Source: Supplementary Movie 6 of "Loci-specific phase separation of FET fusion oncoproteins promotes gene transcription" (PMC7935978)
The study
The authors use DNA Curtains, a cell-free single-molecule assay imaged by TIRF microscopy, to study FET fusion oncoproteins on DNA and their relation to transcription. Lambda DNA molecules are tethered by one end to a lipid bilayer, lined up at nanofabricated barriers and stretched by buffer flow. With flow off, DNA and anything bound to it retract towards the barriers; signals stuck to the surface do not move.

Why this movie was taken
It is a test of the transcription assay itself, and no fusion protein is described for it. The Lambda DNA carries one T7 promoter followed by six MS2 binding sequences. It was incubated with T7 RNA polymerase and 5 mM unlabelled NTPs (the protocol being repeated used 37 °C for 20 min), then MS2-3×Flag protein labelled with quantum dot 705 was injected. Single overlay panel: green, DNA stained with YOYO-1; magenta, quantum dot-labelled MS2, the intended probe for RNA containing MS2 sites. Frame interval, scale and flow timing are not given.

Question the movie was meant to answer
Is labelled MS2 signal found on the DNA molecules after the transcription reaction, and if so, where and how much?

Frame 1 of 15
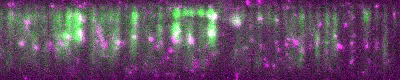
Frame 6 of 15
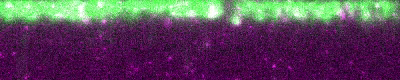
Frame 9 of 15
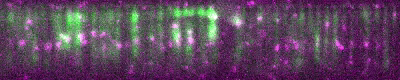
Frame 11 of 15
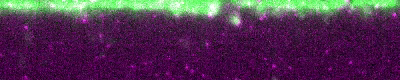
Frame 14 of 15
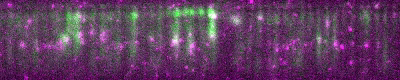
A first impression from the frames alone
MS2 row keeps one distance from the tether through two collapses, with no spread downstream. Seen: the row reappears at about the same distance in frames 1, 9 and 14 and leaves with the DNA in frames 6 and 11. Known: T7 polymerase is processive, so active complexes would be expected to spread downstream or run off. Inference: the probe is held by stalled or NTP-starved polymerase, by an R-loop near the cassette, or by direct binding of probe or polymerase to one DNA site.

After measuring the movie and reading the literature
RNA probe stays near one spot on DNA
In one field of stretched DNA imaged four times after a test-tube transcription reaction, about 20 RNA-probe dots per image sit in a loose row roughly two-thirds of the way along and come back there after each collapse, with only two to four candidate dots further along; what holds them there was not tested.

The tests that would show why the probe stays put (no nucleotides, no polymerase, no cassette, RNase, labelled polymerase) cannot be run on these files, and I found none with MS2 in the paper. What follows is one field, seen in four extended and two retracted images.

The row is real. In four of four extended images the MS2 signal peaks at row 43-44, with 20, 22, 20 and 18 dots in its band; retracted images leave one or two there. The dots are therefore on DNA. Between 42% and 83% find a partner in another image, against about 14% by chance, so many return but 17-58% are not recovered. After the first collapse matched dots sit about one row further out, while stuck dots hardly move. 'One distance' is thus true to about a row.

'No spread downstream' must be narrowed. Beyond the row there are 4, 3, 3 and 2 dots per image, against 3 and 4 false ones; a looser threshold gives 5, 3, 4 and 4 against 2 and 3. There is no clear excess, but a few dots recur downstream in the overlay and were not explained. Added static dots were recovered 90% of the time; blurred moving ones were not simulated. The row itself is several kilobases wide. Four to eight dots per image also lie upstream.

The position is compatible with the cassette, expected at about 0.69 of the DNA by inference from the oligo, cloning sites and insert. Yet two ways of finding strand ends give 0.74 and 0.63, distance hardly follows strand length (r 0.14), and the absolute distance of 6-7 micrometres falls short of 9.12.

My best guess, at even odds, is RNA held by halted T7 polymerase. A study of T7 transcripts on lambda curtains lost the RNA when polymerase was removed, which argues against a bare R-loop, but in another sample. Direct binding of probe to cassette DNA remains open. Nucleotide starvation fits only an inferred wash, since the reaction had 5 mM NTPs.

The paper already shows the row and its retraction in Supplementary Fig. 7f. I found no MS2 position plot or comment on downstream spread. No opened movie repeats the experiment. What is left is a modest count in one field, and a caution: dots retained on DNA do not by themselves measure completed transcription.

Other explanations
(1) MS2-quantum dot, alone or through polymerase, bound at the cassette without RNA: 0.25. For: a fixed site; no NTP-omitted MS2 control found; T7 polymerase can occupy its promoter without NTPs; upstream dots show some binding away from the transcribed region. Against: MS2 is an RNA binder; the paper's gel shift shows RNA binding but does not test DNA.
(2) R-loop without polymerase: 0.1. Against: deproteinised T7 transcripts did not stay on lambda in the other study. Not tested here.
(3) Shortened, snagged or coiled strand ends making the row: 0.1. For: some bright strands end near the row; fixed fraction not supported (r 0.14). Against: mean YOYO reaches half only at row 58.
(4) Surface-stuck dots: below 0.02. Against: 1-2 unmatched dots in the band when retracted.
(5) Other: remainder.
Not exclusive, about 0.3: elongated complexes downstream are missed because they swing or blur near the free end, or lie within the row's several-kb width. YOYO-1 slowing the polymerase is also possible and untested.

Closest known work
Nearest: PMC10783495 (opened). Same: T7 promoter in lambda DNA, T7 transcripts retained and imaged on DNA curtains, with the promoter position marked on kymographs; signal lost when polymerase is removed. Differs: Cy5-UTP not MS2, promoter near 13.8 kb, aim is replication collision; the passages read do not measure downstream spread.
PMC10195810 (opened): same group's review listing MS2 as a curtain read-out; no MS2 positions in passages read.
PMC9303389 and PMC6978322 (search openings only): bacterial polymerase staying on DNA when stalled or after termination.
Left as new: only a count in one field of MS2 puncta in the row against downstream (about 20 against 2-4 per image).

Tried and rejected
Surface-stuck dots: rejected by retracted images. Green bleed-through: regressed out, row persists. Stage drift: stuck spots shift 0.17 rows or less in y. Missed static spots downstream: 90% recovery at amplitude 80; an earlier crowded test at amplitude 25-60 recovered at most 36% and was uninformative. Strand ends: not fully rejected; r 0.14 argues against a row set by strand length but also against a fixed fraction. Movie 4 green spot detection found zero despite visible condensates, so it failed as a positive control and was dropped. Absolute micrometres: not relied on, scale uncertain. No tool calls remain to simulate blur or test recurrence of downstream dots.

